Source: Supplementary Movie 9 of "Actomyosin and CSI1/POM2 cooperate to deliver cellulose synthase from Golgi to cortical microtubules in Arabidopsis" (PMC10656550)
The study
The authors use live-cell imaging, mutants and inhibitors in Arabidopsis thaliana seedlings to study how cellulose synthase complexes, which make cellulose at the plasma membrane, leave the Golgi, and what the cytoskeleton does in this.

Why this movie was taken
It is one of several example recordings of Golgi bodies together with both cytoskeletal systems, in untreated plants carrying three fluorescent markers. GFP-STL2 (green) labels the Golgi, seen as ring-shaped bodies, and some small cellulose synthase-containing compartments; mCherry-TUA5 (magenta) labels cortical microtubules; CFP-fABD2 (cyan) labels actin filaments. The cell is an epidermal cell, by the paper's default from the basal, non-growing region of a 4-day-old dark-grown hypocotyl. Single merged panel, spinning disk confocal; the yellow arrow marks the Golgi body to follow. The printed clock runs from 0 to 35 s over 8 frames, so about 5 s apart. Scale bar 2 µm.

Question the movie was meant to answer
How do the position and shape of the marked Golgi body change over time, and how do they relate to the nearby microtubules and actin filaments?

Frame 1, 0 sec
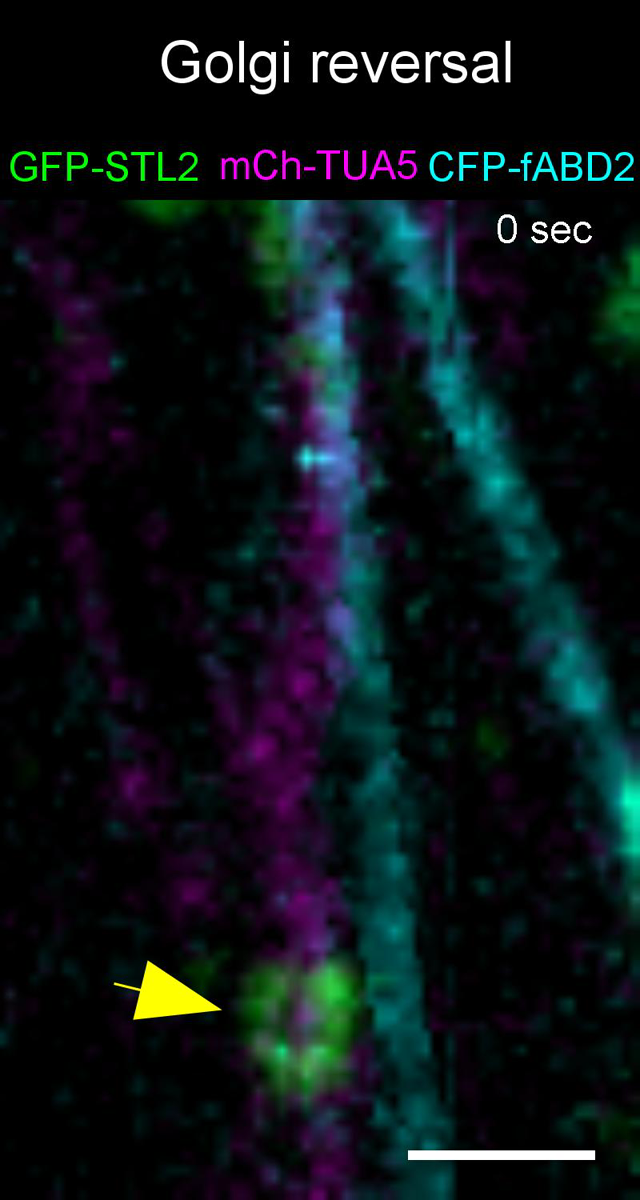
In this hypocotyl epidermal cell, the Golgi assembles cellulose synthase complexes and ships them to the plasma membrane, where they spin cellulose. STELLO2 (STL2), tagged here with GFP, is a Golgi protein that supports their assembly. Plant Golgi are scattered, mobile stacks. From other work, myosins drive their long-range movement along actin, while cortical microtubules mark sites where synthase complexes are delivered and can hold Golgi or small synthase compartments nearby. The movie asks how one Golgi body behaves when both filament systems are within reach, with TUA5 reporting microtubules and fABD2 reporting actin.

At the start, the marked Golgi body is a compact ring about 1.2 µm across, with STL2 concentrated in its rim and little in its centre, as expected for cisternae seen roughly face-on. It lies directly over a microtubule track, whose TUA5 signal runs into the ring and continues beyond it, while a thick actin bundle passes along its flank, almost touching. Farther along, the two tracks converge and overlap. The Golgi could therefore be engaged with either system, or both; overlap at this resolution does not prove attachment. It shows no drawn-out tail or obvious stretching, so nothing yet suggests strong pulling, and its direction of travel cannot be read from one frame.

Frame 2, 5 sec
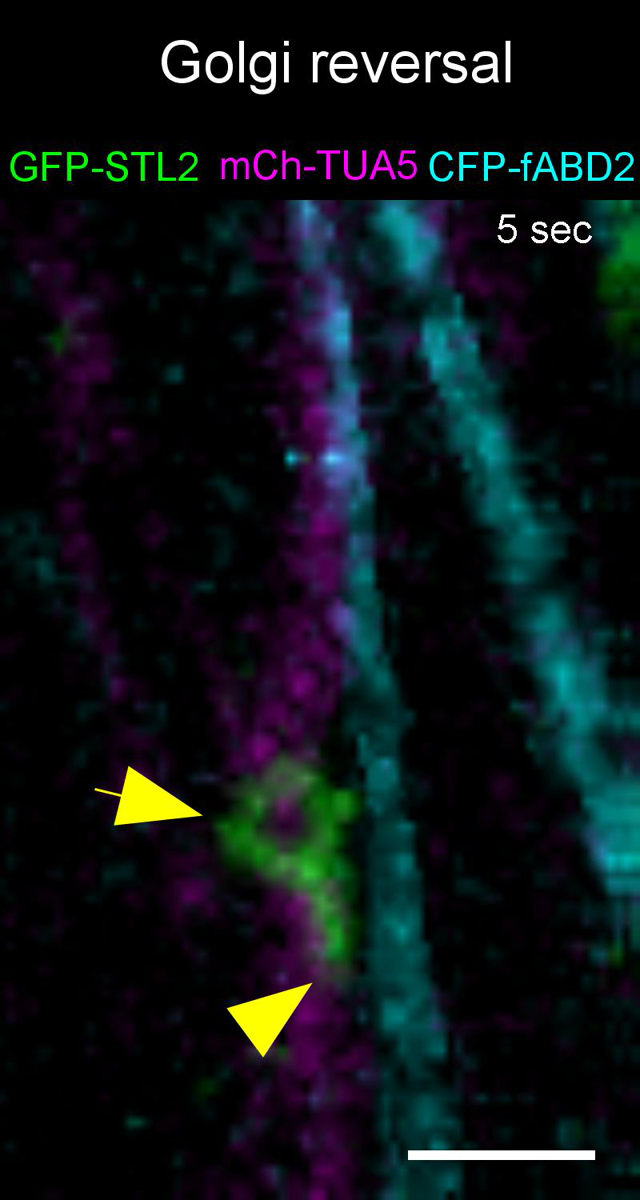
The Golgi body has moved and is stretching as it goes, as if one part were pulled forward while another is held back. In 5 s its ring travelled about 2 µm along the microtubule track, toward where the microtubule and actin tracks converge. That averages about 0.4 µm/s, below the mean Golgi speeds of roughly 0.7–1 µm/s measured in tobacco leaf cells (PMC8514473) but compatible with myosin-driven movement, and the actin bundle still runs close along its flank.

Behind the ring, STL2-labelled membrane now trails as a tail about 1 µm long. Its tip lies along the microtubule track's edge, close to where the leading rim sat at 0 s. The rear of the Golgi has therefore advanced by over 1 µm as well, so it was held back but not fixed. Probably actomyosin pulls the body while an attachment to the microtubule resists; the TUA5 image is the same one as at 0 s, so it gives the track's position but not its state now. The tip also lies only about 0.2 µm from actin, and a tether to the ER or plasma membrane could produce the same tail. The tail is still continuous with the ring, so no compartment has separated.

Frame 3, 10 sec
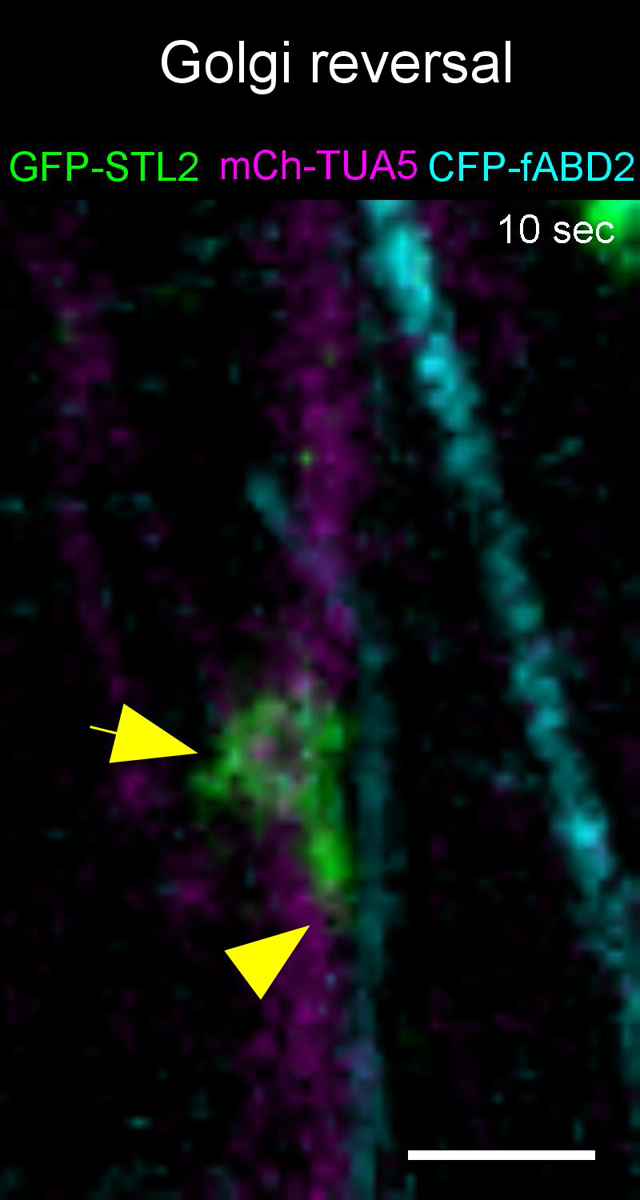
The Golgi body keeps going the same way but has slowed sharply, and its tail is now coming along with it. The ring advanced only about 0.7 µm along the microtubule, roughly 0.14 µm/s against 0.4 before, and the tail tip moved almost as far. The tail therefore barely lengthened, which weakens the idea of a fixed tether at its tip; a sliding or repeatedly re-forming microtubule contact, or simple drag, fits better.

Actin is remodelling meanwhile. The bundle beside the Golgi is thinner and its fABD2 signal weaker, and ahead of the Golgi it no longer follows the microtubule but veers across it and ends. Losing actin track could reduce myosin's pull and explain the slowdown, though continued resistance from the microtubule could too.

STL2 is now brightest in the tail, while the ring is less regular, with a short projection on the side away from actin. The tail remains connected, so no compartment has been released.

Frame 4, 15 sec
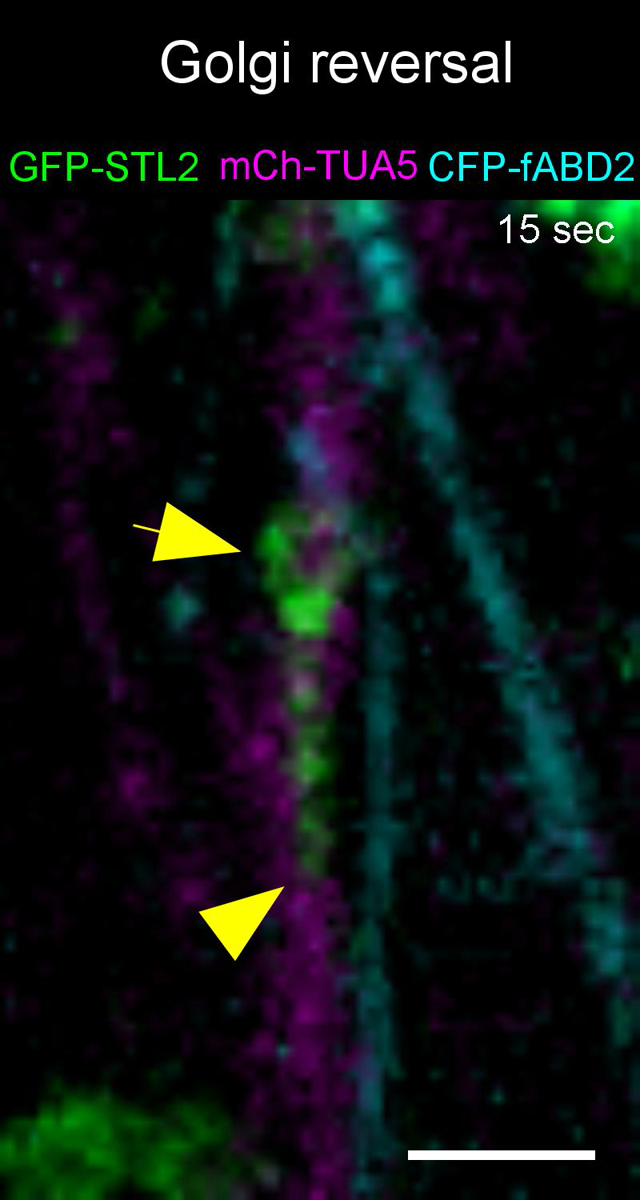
The Golgi body is being pulled forward hard and is outrunning its tail, so the membrane between them is drawn out. The ring advanced about 2 µm in 5 s, back to roughly 0.4 µm/s, while the tail tip moved only about 0.5 µm: some 0.4 µm forward and 0.3 µm sideways, away from the flanking actin. The tail has grown from about 1 to 2.5 µm, becoming thin and beaded.

The tip has kept creeping at close to its earlier pace, so the stretch comes from the body's surge, not from a contact that has newly locked. A slipping or repeatedly re-forming attachment, or drag, still fits better than a fixed tether. The tail lies along the microtubule track, and its tip, which nearly touched actin at 10 s, is now roughly 0.5 µm clear of it. That favours a microtubule-associated contact, although the TUA5 image is still the one from 0 s and an ER or plasma-membrane tether remains possible.

The ring has reached the place where actin crosses the microtubule, consistent with myosin pulling there. The free end of that crossing segment has itself shifted about 0.5 µm forward, so moving actin may have helped carry the body. Because speed recovered while the flanking actin stayed thin, actin loss alone explains the earlier slowdown poorly. STL2 is concentrated at the tail's base and weaker along it; the beads may be thin spots, but no separation is clear.

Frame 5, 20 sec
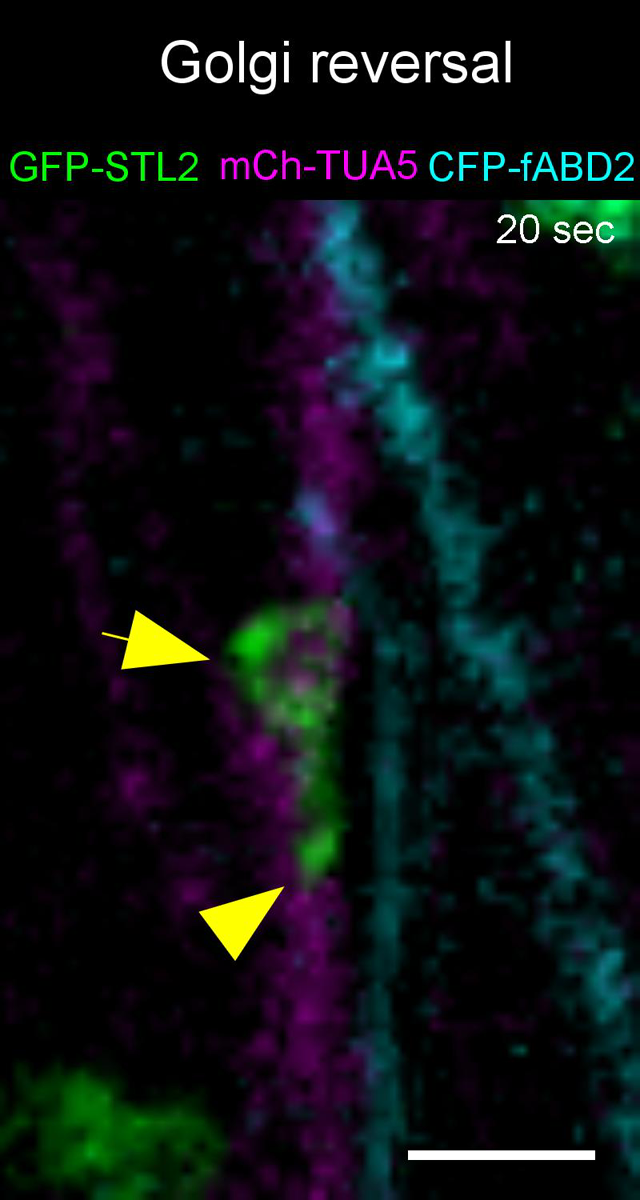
The Golgi body has reversed. Its ring moved back about 1 µm toward its tail in 5 s, roughly 0.2 µm/s and about half the speed of the forward run, while the tail tip, which had crept forward until now, stayed put on the microtubule track. The tail shortened from about 2.5 to 1.6 µm and thickened, so the body returned toward its tip.

This is the first interval in which the tip behaves as a firm anchor. Probably the forward pull was lost and tension in the stretched membrane drew the body back. The ring has left the short actin segment crossing the microtubule, as expected if myosin let go there, but that segment also shifted back about 0.7 µm, so the actin itself may have given way. Myosin on oppositely oriented flanking actin, or a microtubule motor, could also reverse the Golgi.

STL2 is now concentrated at the anchored tip and the far rim of the ring. The tail remains continuous, so the earlier beading did not lead to separation here.

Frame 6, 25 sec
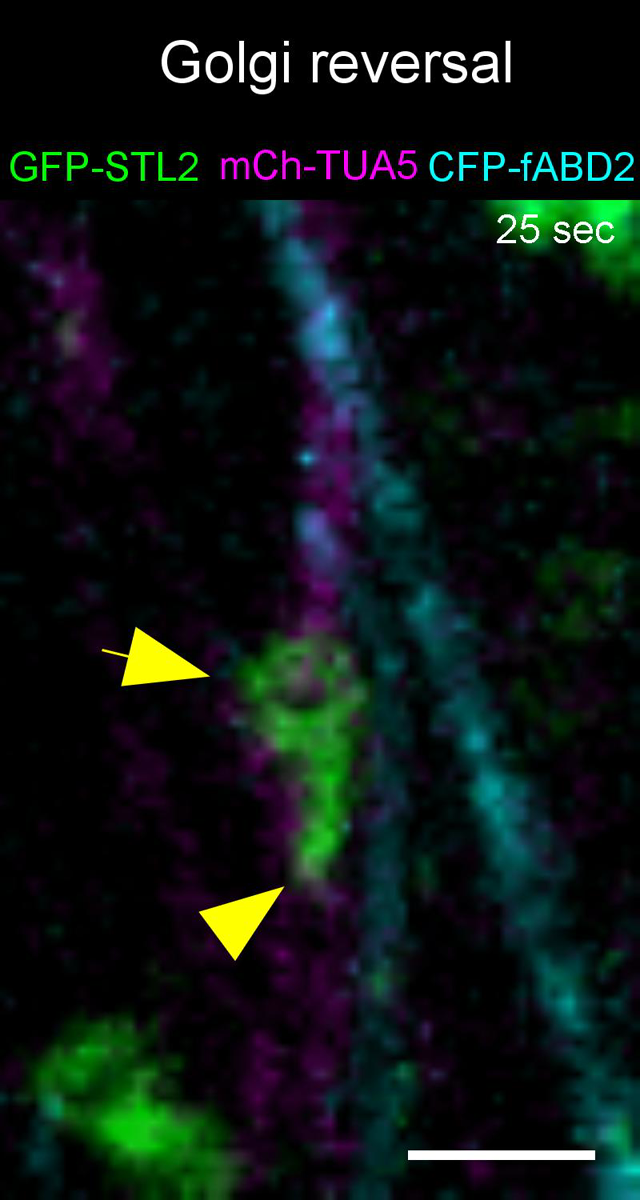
The Golgi body is still drawing back toward its anchored tail, but much more slowly. Its ring moved only about 0.35 µm further back in 5 s, roughly 0.07 µm/s against 0.2 before, while the tail tip again stayed put. The tail is slightly shorter and clearly thicker: STL2 along its middle is about twice as bright as at 20 s and now outshines the ring, as expected if drawn-out membrane is gathering back up. The ring is rounder, with STL2 spread more evenly around it and the bright patch on its far rim gone. A backward pull that weakens as the membrane shortens fits elastic recoil, although a motor could also have slowed or paused.

Actin is rearranging independently: the oblique bundle swept about 0.5 µm sideways and now meets the microtubule ahead of the Golgi, which did not follow it. Thin actin still runs against the ring's flank, so myosin contact remains possible there.

This is the first new view of TUA5 since 0 s. The track is still in the same place, and its signal beneath the tail tip is undiminished, which supports an anchor on it. Behind the tail the signal is only about half as strong, so part of a microtubule bundle there may have depolymerised or left focus at some time in those 25 s. No STL2 compartment has separated.

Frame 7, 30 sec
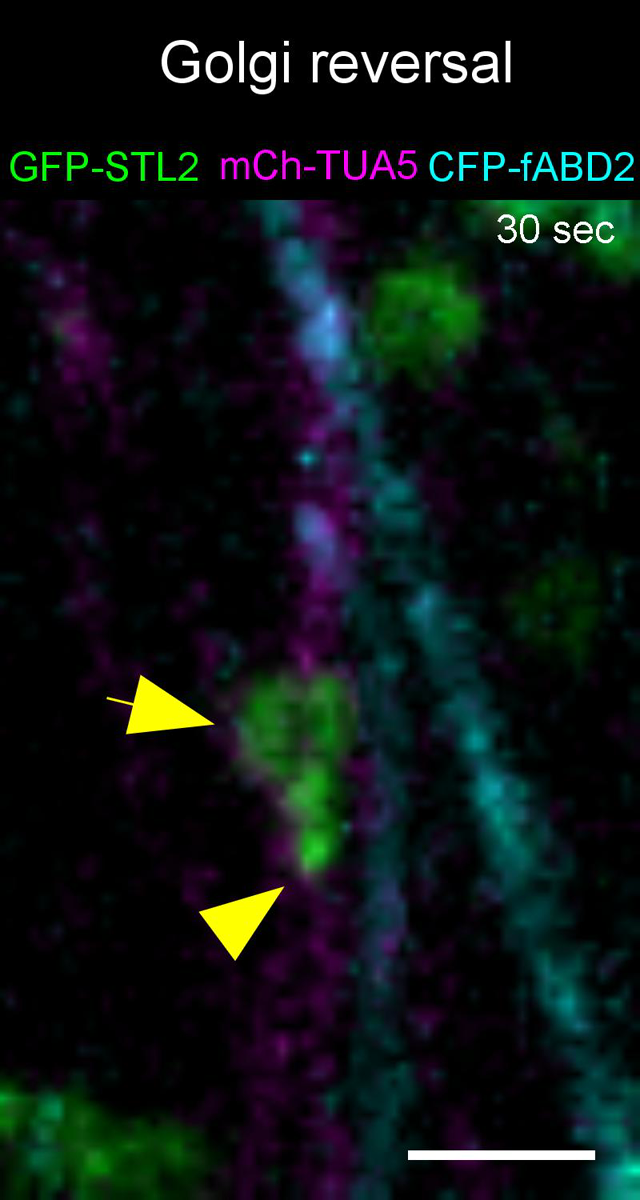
The Golgi body is still being drawn back toward its anchored tail, at about the same slow pace. Its ring moved back another 0.4 µm or so, about 0.08 µm/s, while the tail tip held within about 0.1 µm on the microtubule track, where a new TUA5 image again places it. The tail shortened from roughly 1.4 to 1 µm. Three intervals with a nearly fixed tip strongly favour an anchor there. A speed that no longer falls as the tail shortens fits simple fading recoil less well; intermittent myosin drag or a microtubule motor may contribute.

The fABD2 picture repeats the one from 25 s, so whether actin moved during this step cannot be told, and a contribution from it is neither supported nor excluded.

STL2 is now brightest in two lumps, at the tail's tip and base, while the ring is dimmer and its centre narrowed to a slit, perhaps because it tilted. The lumps remain connected. Another Golgi has appeared beside the convergence of the tracks, showing that neighbours remain mobile.

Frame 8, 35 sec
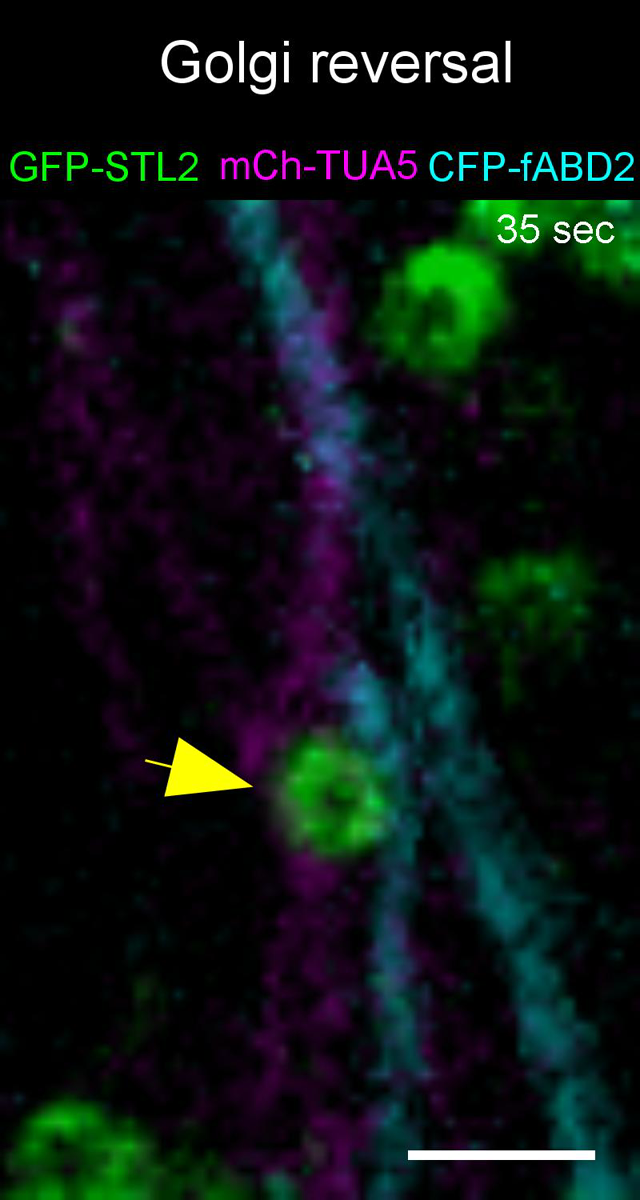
The Golgi body has completed its reversal and taken its tail back in, recovering a compact ring about 1.2 µm across, as at the start. The ring moved about 0.8 µm in 5 s, roughly 0.17 µm/s, and its rear rim now sits within about 0.25 µm of where the tail tip was. The body therefore came back to the tip's site, as a persistent anchor predicts. The tip can no longer be followed, however, so it may have let go only now and let the last micron of tail shorten from both ends. STL2 again fills the rim, and no separate compartment is visible where the tail ended, so the stretched membrane was probably reabsorbed rather than released.

The speed rose again as the tail vanished, which counts against simple fading recoil alone. Actin may have contributed. The ring has shifted about 0.4 µm sideways, off the middle of the microtubule track and into contact with a short, bright actin segment and the flanking bundle. The free end of actin that crossed the track ahead of the Golgi at 25 s, its last independent view, now lies about 1.7 µm farther back, if it is the same end. Sliding or shortening actin, backward-pulling myosin or loss of a restraining contact is possible, but none is shown. Overall, the Golgi fits a tug-of-war between actin-based pulling and microtubule-associated anchoring, in which the forward pull was lost before the tail broke.

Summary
The Golgi, where STL2 helps cellulose synthase complexes assemble, behaved as a deformable organelle that was pulled while one part was held. From other work, myosins move plant Golgi along actin, and microtubules can hold Golgi and synthase compartments (PMC3402901, PMC8745698). At 0 s the marked Golgi was a compact ring over a microtubule track, beside an actin bundle. It advanced about 2 µm by 5 s, trailing an STL2-labelled tail, slowed by 10 s as the tail followed, then surged another 2 µm by 15 s, outrunning a still-creeping tail tip and stretching the tail to about 2.5 µm. From 15 to 30 s the tip stayed nearly fixed while the body reversed unevenly toward it, and by 35 s it was again a compact ring there, still over 2 µm ahead of its starting point. The stretched membrane was probably reabsorbed, since no release was seen. I infer actomyosin pulling against microtubule-associated anchoring; no motor or tether is visible.

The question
The movie answers the descriptive question clearly and the mechanistic one only partly. The Golgi goes from ring (0 s) to tailed (5–10 s), strongly stretched (15 s), shortening (20–30 s) and ring again (35 s), running forward and then back along the microtubule. From 15 to 30 s the tail tip stays on that track, about 0.3–0.5 µm clear of flanking actin, which supports anchoring there. One TUA5 image serves from 0 to 20 s and one fABD2 image at both 25 and 30 s, so microtubule dynamics before 25 s and actin at 30 s are not reported; new TUA5 views at 25 and 30 s do place the tip on the track. The body lies beside or near crossing actin during its advance, and actin contacts it at 35 s. An ER or plasma-membrane tether, a microtubule motor or oppositely oriented actin remains possible. One untreated Golgi cannot establish cause.

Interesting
First, the free end of the actin crossing the microtubule shifted in the same direction as the Golgi: about 0.5 µm forward from 10 to 15 s, 0.7 µm back by 20 s, and a further 1.7 µm back between 25 and 35 s. Sliding or shortening actin may have carried the Golgi or released it. Confidence is moderate for the shift, lower after 25 s because the end may not be the same one, and low for cause; faster imaging, and latrunculin or myosin mutants, could test it.

Second, STL2 was brightest in the tail at 10 and 25 s and in lumps at its tip and base at 30 s. In companion recordings, similar tails carry synthase (CesA6) with STL2 but little of the cis-Golgi marker SYP32, which favours a specialised domain over a simple extension of the whole stack. Confidence is moderate for tails in general, low for this one, where neither marker was present; labelled synthase here would test it.

Third, the anchor seemed to slip until 15 s, then hold. It may be a repeatedly re-forming link. Confidence is moderate for the behaviour, low for its identity; oryzalin, mutants lacking microtubule linkers, and an ER marker could test it.

